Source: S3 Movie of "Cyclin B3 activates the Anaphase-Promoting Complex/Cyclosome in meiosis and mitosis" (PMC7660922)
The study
The authors study how Cyclin B3 (CycB3), a partner of the kinase Cdk1, acts in cell division in Drosophila, using eggs, embryos and cultured cells. In the cultured cells they deplete CycB3 by RNAi and film living cells in mitosis.

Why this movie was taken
It is the control for the CycB3 RNAi films. It shows Drosophila D-Mel cultured cells transfected with a control dsRNA made from the bacterial kanamycin resistance gene (KAN). The frames do not print the dsRNA; this comes from the caption and file order. Three panels, left to right: CycB-GFP (green; tagged Cyclin B, a mitotic cyclin, whose fluorescence reports its amount and location), Lamin-RFP (magenta; tagged lamin, marking the nuclear envelope) and the merge. Spinning-disk confocal, projection of 3 planes in focus through the nucleus. One frame every 4 min; the printed clock runs from -48 to 68 min, and the caption does not say what time zero is. Scale bar 10 µm.

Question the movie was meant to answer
Where is Cyclin B in a control cell, and how does its level behave over time as the cell goes through division?

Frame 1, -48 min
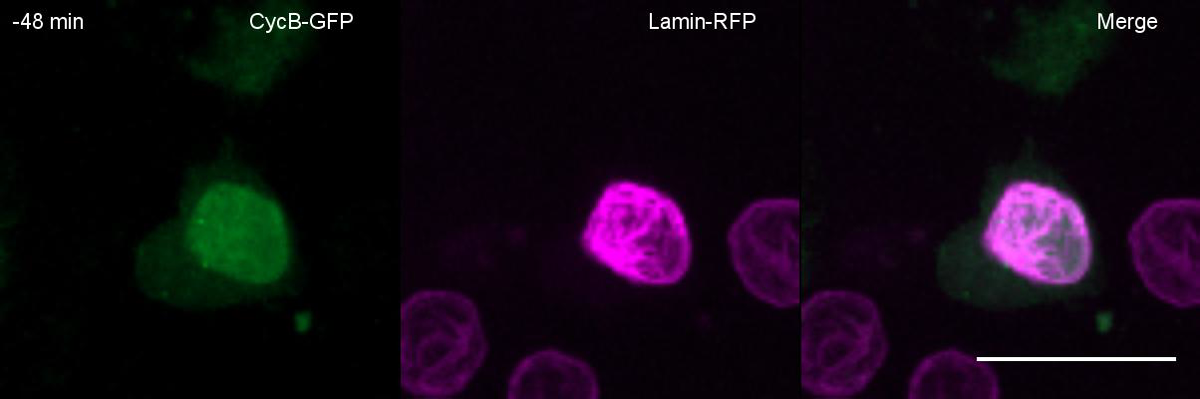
The cell at the centre is still in interphase or very early mitosis: its nuclear envelope is closed, yet it already holds a substantial pool of Cyclin B. In cycling cells generally, Cyclin B builds up through G2 and activates Cdk1, and active Cyclin B-Cdk1 drives chromosome condensation, lamina disassembly and spindle assembly. Once the chromosomes are properly attached, the APC/C ubiquitinates Cyclin B for proteasomal destruction, Cdk1 activity falls, and the cell can separate its chromatids, rebuild its nuclei and divide. This control dsRNA has no fly target, so the film should give the normal timing of Cyclin B loss, against which CycB3-depleted cells can be judged.

Lamin-RFP forms an unbroken rim with deep folds across the nucleus, so the lamina has not disassembled. CycB-GFP is more concentrated inside that rim than in the surrounding cytoplasm. Cyclin B is usually mostly cytoplasmic until prophase, when it moves into the nucleus, so this cell is probably approaching mitosis, though tagged, possibly overexpressed cyclin could also accumulate there earlier. Faint CycB-GFP points near the nuclear edge might be centrosomes. The neighbouring nuclei have intact laminae but little CycB-GFP, perhaps because they are earlier in the cycle or express little reporter.

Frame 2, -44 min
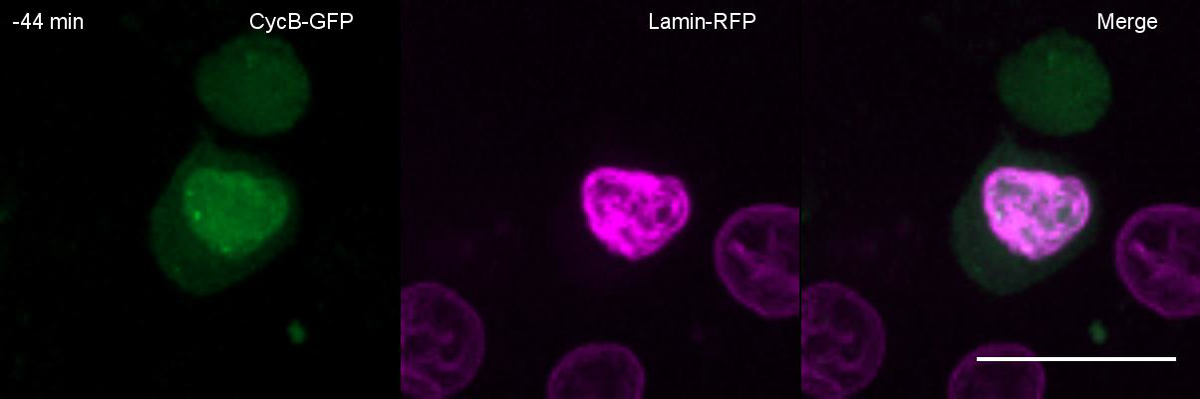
The central cell has not yet broken down its nuclear envelope: Cyclin B is still concentrated in the nucleus, and Lamin-RFP still encloses it. The nucleus has gone from a smooth oval to a slightly smaller, more angular outline, still crossed by the coarse lamin folds it had before and barely indented. In prophase, centrosomal microtubules can pull on and indent the envelope, so this could be an early mitotic change, but rotation of an already folded nucleus or the cell changing shape would look similar and fit such a mild change. The cytoplasm has also drawn into a more compact body, perhaps as the cell starts to round. The CycB-GFP points on one side of the nucleus persist and are a little clearer, which keeps centrosomes possible without proving it.

The cell above now shows a round, sharply bounded body filled evenly with CycB-GFP and no lamin rim. It may be rounded in mitosis, or may simply have come into focus while expressing little Lamin-RFP.

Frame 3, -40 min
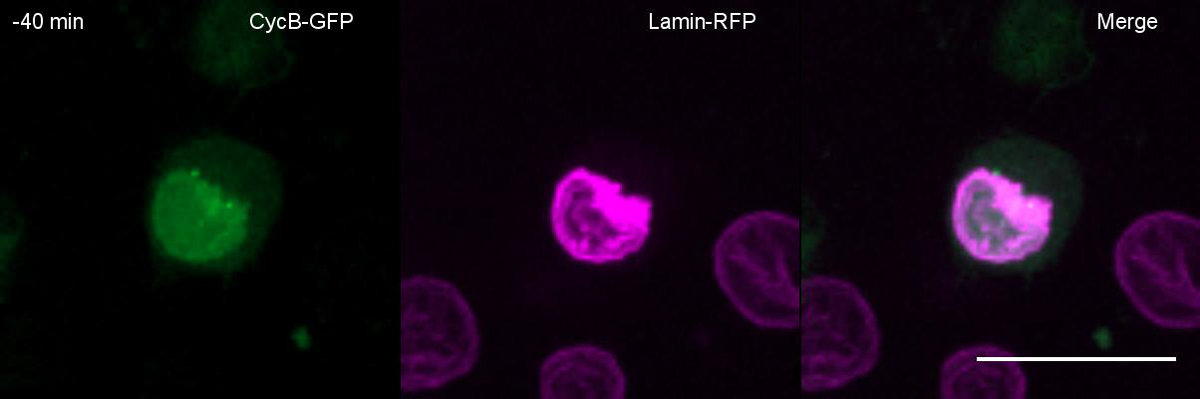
The central cell is still holding its Cyclin B inside a closed nucleus, but the envelope is now being pushed in or gathered on one side. The lamina facing most of the cytoplasm has become a notched, jagged edge with dense Lamin-RFP, while the opposite side stays smoothly curved. The density probably reflects overlapping folds rather than new lamin. CycB-GFP points line this notched edge, which supports centrosomes and their microtubules pressing on the envelope, as in prophase. There seem to be more than two points, however, so not all can be centrosomes. The cytoplasm-rich side and the points have both switched to the other side of the nucleus, so rotation of the cell probably explains part of the shape change. The cell is scarcely rounder than 4 min ago and still has fine spikes at its edge, so mitotic rounding is not yet established.

The cell above has dimmed and lost its sharp, round border. Moving out of focus could explain this, so it does not establish Cyclin B destruction.

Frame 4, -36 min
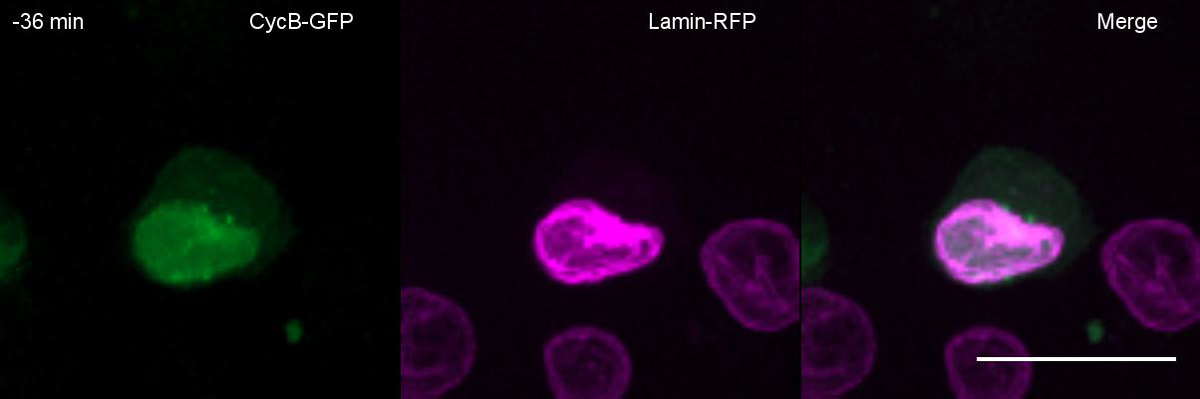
The central cell is still keeping Cyclin B in a closed nucleus, so it has not entered open mitosis, but its nucleus is under uneven mechanical strain. Over these 4 min the nucleus has stretched into a pear shape and lies against one side of the cell. The jagged notch has smoothed into a shallow concavity, with Lamin-RFP still dense along it. An envelope that deforms and relaxes this quickly is probably being pushed or pulled by microtubules or cortical actin while its lamina remains continuous; rotation of a folded nucleus could add to the change.

CycB-GFP points still sit along the concave, cytoplasm-facing edge, and a fainter one may lie on the opposite side. Separating centrosomes could give that arrangement, but the points cannot be followed individually. A very faint Lamin-RFP haze in the cytoplasm could be soluble lamin, but it is too weak to indicate disassembly. Cyclin B shows no clear loss.

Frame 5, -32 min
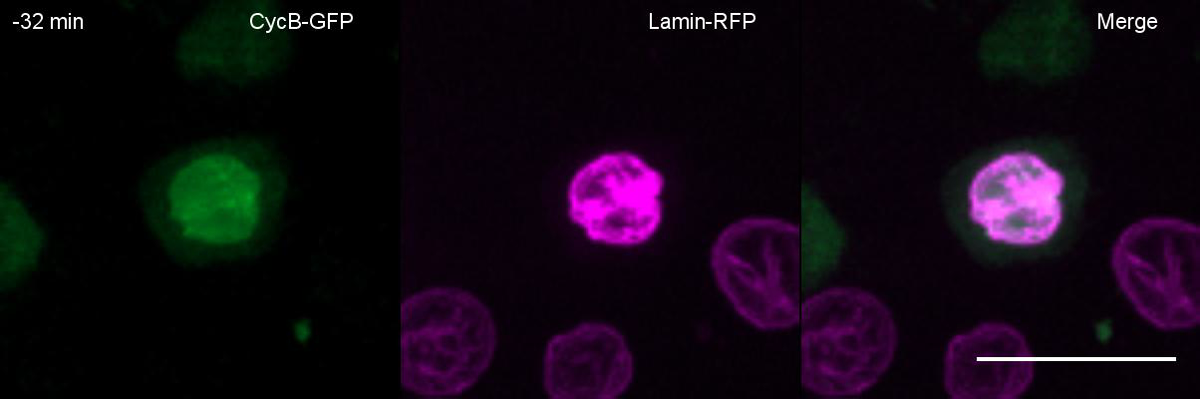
The central cell still keeps its Cyclin B in a closed nucleus, and that nucleus has recoiled from a pear shape to a compact, rounded one with cytoplasm on all sides. The strain that stretched it was therefore reversible, as expected of a lamina that is still connected. Lamin-RFP now forms broad, dense folds across the nuclear face, probably because the same envelope is gathered over a smaller profile, although viewing an elongated nucleus end-on would look similar.

The envelope is notched at two places on roughly opposite sides, with a faint CycB-GFP point at one of them. Separated centrosomes indenting the envelope in prophase could do this, but most of the earlier points are no longer distinct, so this remains a guess. The faint cytoplasmic Lamin-RFP haze has not grown, which argues against the start of lamina disassembly. Cyclin B shows no clear loss.

A CycB-GFP-containing cell is visible above again, so if it is the same one, its earlier dimming was probably focus rather than Cyclin B destruction.

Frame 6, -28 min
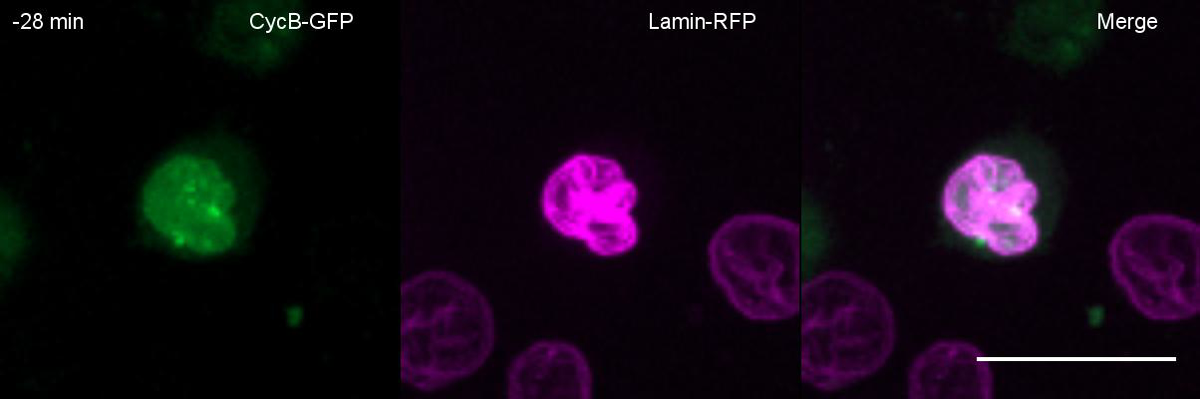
The central cell's nucleus is being constricted more deeply while its lamina stays continuous, and Cyclin B is still concentrated inside. The two shallow notches have become clefts, or new ones have formed, so a lobe is now partly set off from the rest of the nucleus. A distinct CycB-GFP point sits in each cleft, and one of them lies just outside the Lamin-RFP rim. Cyclin B is known to gather at centrosomes before envelope breakdown, so this pairing makes two separated centrosomes, with microtubules pressing into the envelope, more likely than before.

It is still not proof. Weaker points are scattered over the nucleus, and these could be Cyclin B on chromatin or kinetochores, or cytoplasmic cyclin caught in folds. The reappearance of points that had faded 4 min ago suggests that they move in and out of focus. The nucleus again lies to one side of the cell, so rotation may also contribute. With no clear cytoplasmic lamin and no clear loss of Cyclin B, the cell is probably in prophase, before envelope disassembly.

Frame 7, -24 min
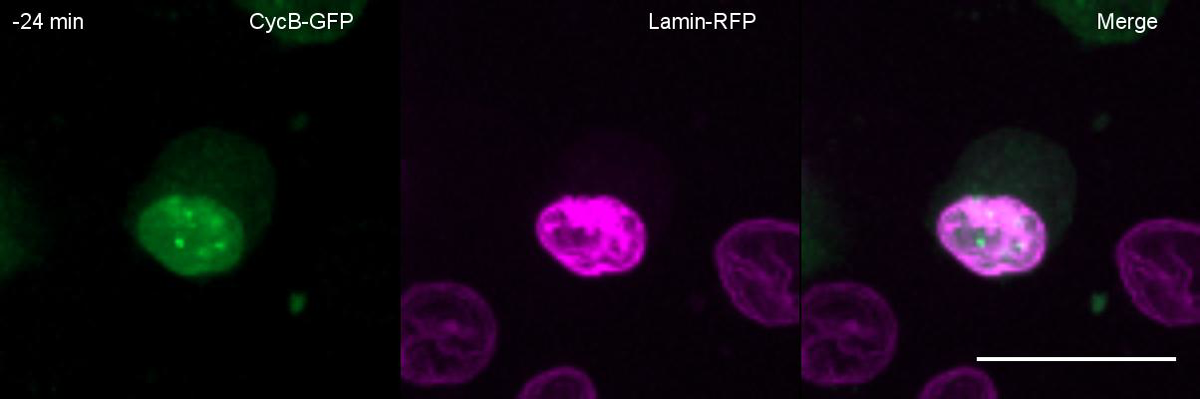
The central cell still keeps its Cyclin B in a closed nucleus, but the deep clefts have gone and the nucleus is now a compact oval against one side of the cell, with most of the cytoplasm on the other. Either the forces pinching the envelope relaxed, or the nucleus turned so that its indentations face along the viewing axis. The remaining dense Lamin-RFP folds show that the envelope is still gathered, so turning probably contributes.

The brightest CycB-GFP points now lie over the nuclear face, two of them in lamin-poor gaps, instead of at the nuclear edge. Centrosomes in dents seen face-on would look like this, but so would Cyclin B foci inside the nucleus, and several weaker points remain. This weakens the centrosome reading of the previous note.

A faint Lamin-RFP haze is visible in the cytoplasm, but the rim is continuous, so disassembly is not evident. Cyclin B shows no clear loss.

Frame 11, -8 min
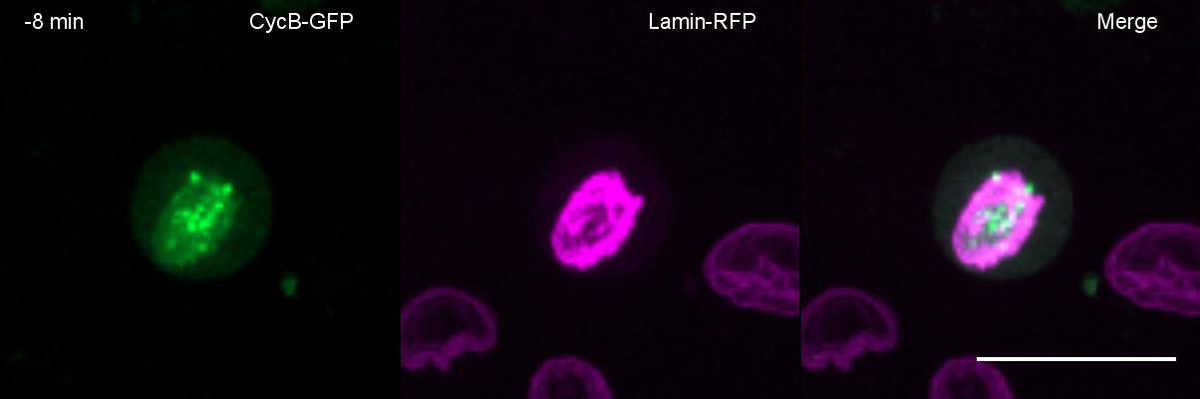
The central cell is probably in late prophase, close to envelope breakdown. It rounds up between -24 and -20 min, and its nuclear Cyclin B changes from a diffuse pool with a few points to many bright foci, which gather near the middle of the nucleus from -12 min. In fly S2 cells Cyclin B-GFP is reported at kinetochores and centrosomes (PMC6706241), so the inner foci are probably kinetochores on condensed chromosomes being drawn together. One or two of the brightest points instead sit on or just outside the lamina edge, where centrosomes would lie.

Diffuse nuclear Cyclin B peaks at -16 min at almost 4 times the cytoplasmic level, against about 3 times at the start, while the whole-cell signal stays level. The existing cyclin is therefore becoming concentrated in a shrinking nucleus rather than being made or destroyed. By -8 min the contrast has slipped to about 3.3 and soluble lamin has barely risen, so any envelope leak is slight. Lamin-RFP becomes jagged and then narrows around the foci, but stays dense. S2 cells can enter prometaphase with a lamina that is continuous except for polar gaps (PMC6003134), so the earliest prometaphase is not excluded.

A neighbour's nucleus also indents deeply without evident CycB-GFP, so nuclear indentation alone is a poor mitotic marker here.

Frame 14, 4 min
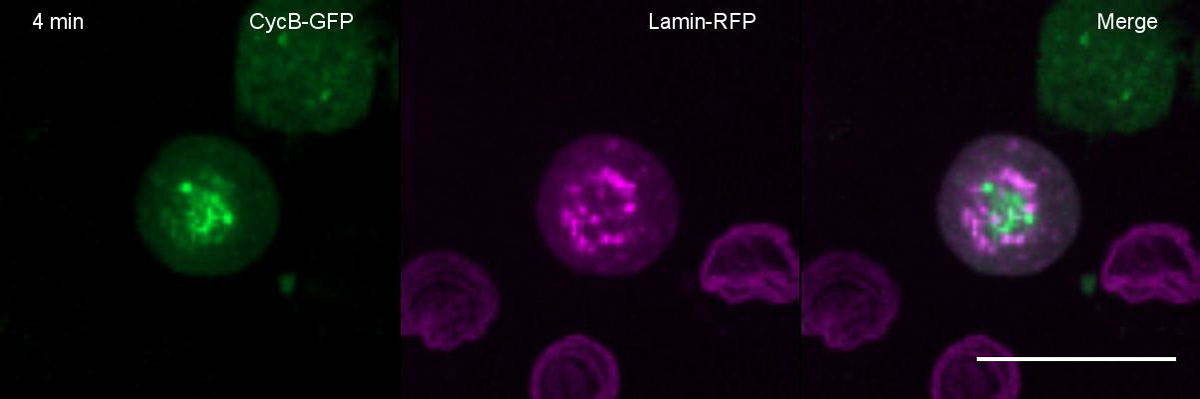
The central cell is now disassembling its lamina, the clearest sign so far that it is in prometaphase. Soluble lamin starts to rise in the cytoplasm by -4 min while Lamin-RFP still encloses the nucleus; by 0 min it has nearly doubled from its -8 min level as the rim thins, and by 4 min only separate patches remain in a brighter haze. Cdk1 phosphorylation is known to depolymerise lamins, which would explain this spread over a few minutes. In fly S2 cells the lamina likewise disintegrates during prometaphase (PMC6003134). The clock's zero may mark this onset.

The diffuse nuclear Cyclin B, still about 3 times the cytoplasmic level at -4 min, falls to about twice by 4 min as the cytoplasmic signal rises, so the pools are mixing but are not yet equal. Its foci have gathered into a tangled central cluster, probably kinetochores or chromosomes being captured by a forming spindle. Two brighter points lie on opposite sides of this cluster. They resemble the points that lay on or outside the lamina edge at -4 and 0 min, so they are probably centrosomes taking up positions as spindle poles. Cyclin B persists in both cytoplasm and foci, so wholesale destruction has not begun, as expected while kinetochores are still attaching.

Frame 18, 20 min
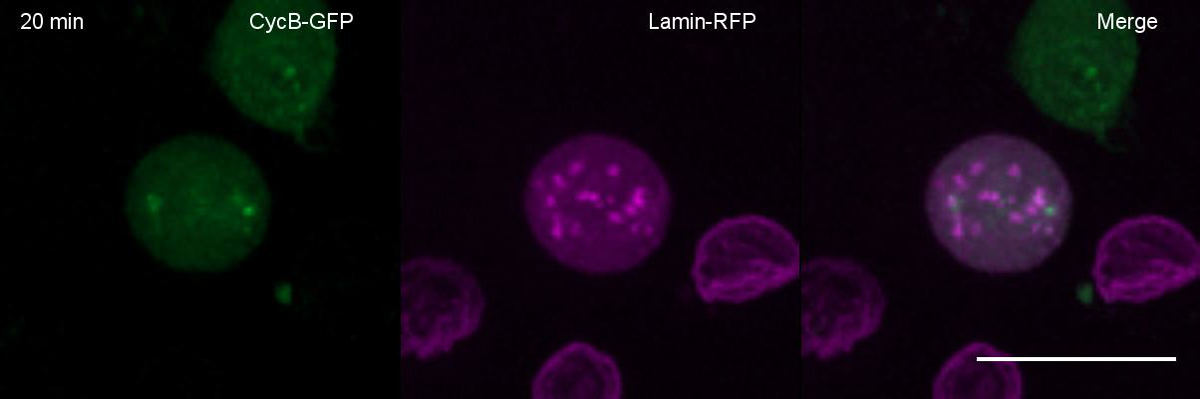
The central cell has built a bipolar spindle and then abruptly lost about two-thirds of its spindle-associated Cyclin B, probably as it leaves metaphase. From 4 to 16 min, the two brightest CycB-GFP points align on opposite sides of the central foci, which now supports calling them spindle poles. The foci become fewer and more compact by 16 min, consistent with chromosomes congressing and kinetochores attaching.

Between 16 and 20 min, the central foci almost disappear, and the poles dim and lie nearly 40% farther apart. This timing fits spindle checkpoint release and anaphase spindle elongation, but without a chromosome marker, anaphase is inferred. The signal in the imaged planes falls by about a quarter, while the cytoplasm falls by only about 5%. Cyclin simply released from the spindle should have brightened the cytoplasm, so destruction at the spindle is more likely, though dilution into cytoplasm outside the imaged planes could hide some release. The poles keep visible cyclin after the centre has lost it. This matches S2 cells, where the centrosomal pool is reported to resist degradation longest, in contrast to fly embryos (PMC6706241). Bleaching would not remove the foci so selectively.

Soluble lamin still fills the cell around scattered Lamin-RFP remnants, with no sign of nuclear rebuilding.

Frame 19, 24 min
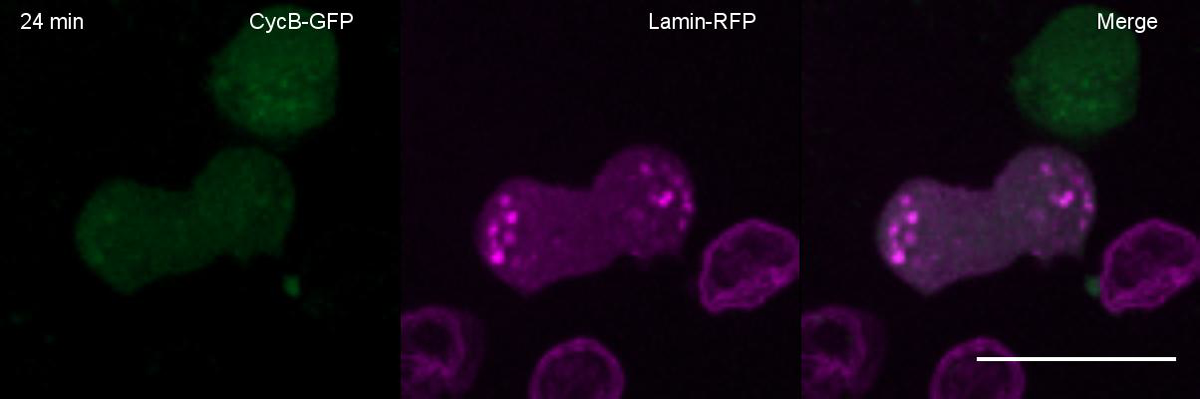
The central cell has left metaphase and begun cytokinesis: within 4 min it went from a sphere to an elongated dumbbell with an indented waist. This strongly supports the anaphase call at 20 min. When Cdk1 activity falls, the central spindle is known to be able to activate Rho1 at the equator and drive actomyosin contraction. The furrow is uneven, cutting deeper on one flank, and the two halves are still broadly joined.

CycB-GFP has lost its pole foci, and its cytoplasmic signal is now about a sixth lower, while the neighbour above has not dimmed. Soluble lamin in the same cytoplasm has not dimmed either, so thinning of the elongating cell cannot explain the fall. This fits APC/C-driven destruction spreading beyond the spindle pool. Substantial Cyclin B signal remains.

Lamin-RFP remnants have cleared from the midzone and clustered toward both ends, probably carried with separating spindle poles or attached membranes. Lamin remains largely soluble, and no new nuclear rim has formed.

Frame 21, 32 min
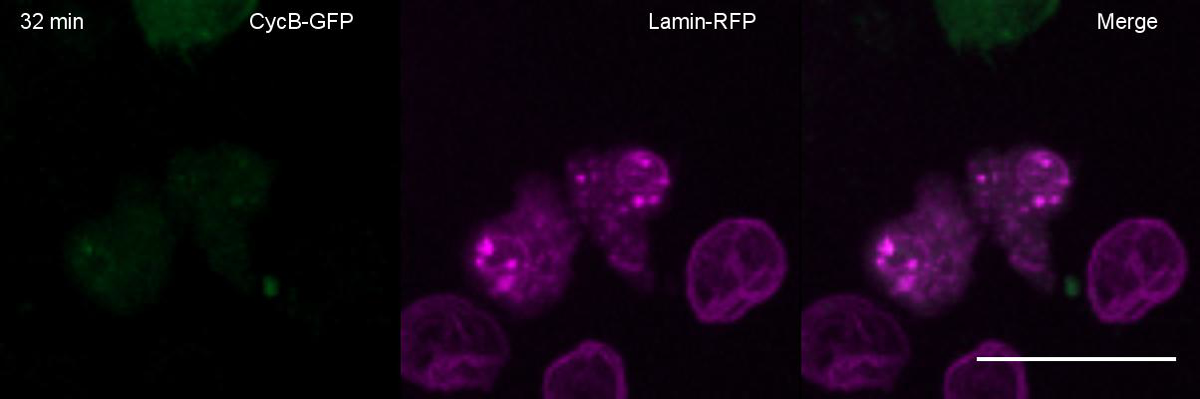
The central cell has nearly divided and is returning to interphase: Cyclin B keeps falling while its daughters rebuild nuclei. By 28 min the furrow leaves only a narrow junction, and both daughters bulge beside it, probably as the cortex blebs under actomyosin tension. By 32 min they are spreading and look almost separate, though a thin bridge could be too faint to see.

A small Lamin-RFP ring appears in the upper daughter at 28 min and is larger and clearer by 32 min, when the lower daughter shows a fainter one. Falling Cdk1 activity is known to let phosphatases dephosphorylate lamins, so they can reassemble around chromatin. The lag between daughters may be real or a matter of focus. Bright lamin remnants persist beside both rings, and soluble lamin remains.

Cytoplasmic CycB-GFP drops steeply, reaching roughly 40% of its 16 min level by 32 min, so some Cyclin B is still left when the first lamin rings appear. Soluble lamin in the same cytoplasm hardly changes and the neighbour above stays bright, so neither spreading nor bleaching explains the fall and APC/C-driven destruction does. Most of the cytoplasmic loss therefore follows the inferred anaphase onset.

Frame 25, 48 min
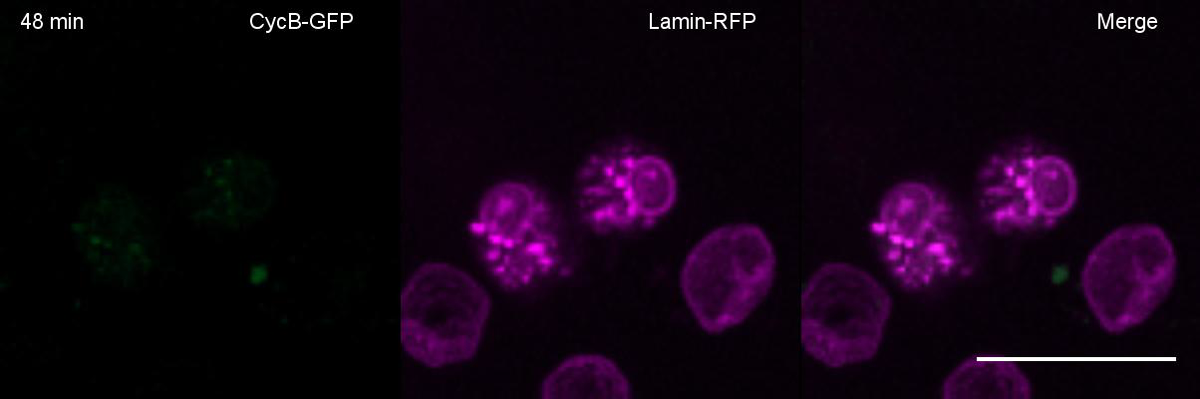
The two daughters have now closed their nuclei and lost almost all their Cyclin B, so they have left mitosis and are in early interphase. The lower daughter's lamin rim, incomplete at 32 min, becomes a clear oval by 40 to 44 min, so it catches up with its sister and the earlier lag was short. Both nuclei are still much smaller than their neighbours', but the upper one lengthens by about a fifth between 40 and 48 min, as expected when nuclear import starts to expand it, though turning could add to this.

The diffuse lamin gives way to many bright cytoplasmic clumps beside each nucleus. With Cdk1 activity low, lamin can reassemble, and the surplus, perhaps from overexpression, probably collects on cytoplasmic membranes.

CycB-GFP continues to fall until about 44 to 48 min, leaving faint specks, with no visible recovery, consistent with continued APC/C activity. The specks lie among the lamin clumps, so some may be bleed-through rather than cyclin.

The upper daughter stretches toward its sister at 40 min, then both round up and separate clearly by 44 min. The bright neighbour leaves view by 48 min, so its disappearance does not report destruction.

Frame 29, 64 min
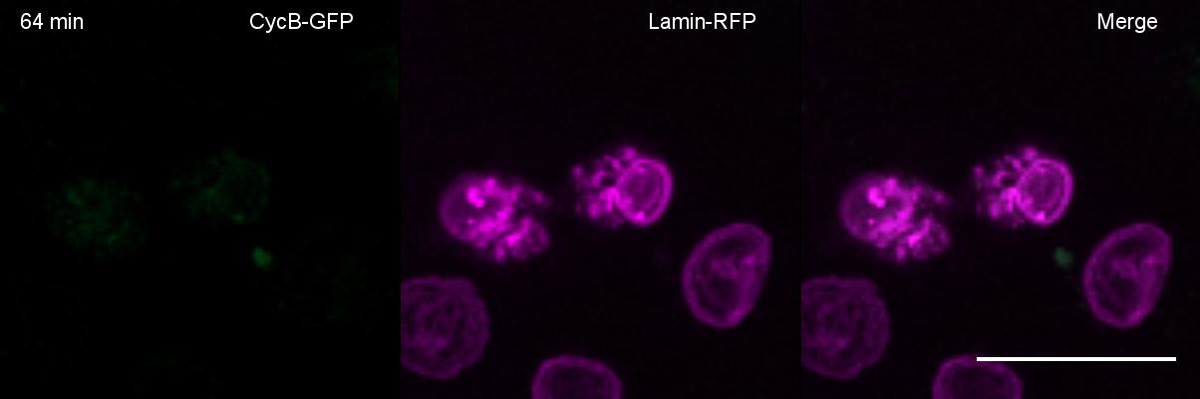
Both daughters remain in early interphase with Cyclin B held low. Over 16 min the faint CycB-GFP residue neither rises nor falls clearly, as expected if APC/C stays active in G1 and little new cyclin is being made. In the upper daughter, the residue partly traces the nuclear rim as well as the lamin clumps. Neighbours that express lamin but almost no CycB-GFP show a weaker signal of the same kind along their rims, so at least part of the residue is bleed-through rather than cyclin. A bright CycB-GFP cell shows its edge at 52 min, but on another side of the view from where the neighbour left and where a second such cell had appeared before, so it may not be the same one.

The upper daughter's nucleus keeps a continuous lamin rim and is slightly larger by 52 min, then varies in shape without clear further growth. The lower daughter's nucleus shifts from one side of its cell to the other and back, so its unclear rim at 52 to 56 min probably reflects rotation or focus, not breakdown. Cytoplasmic lamin clumps persist, becoming somewhat finer and more connected beside the upper nucleus; surplus lamin has not visibly been absorbed into the envelope.

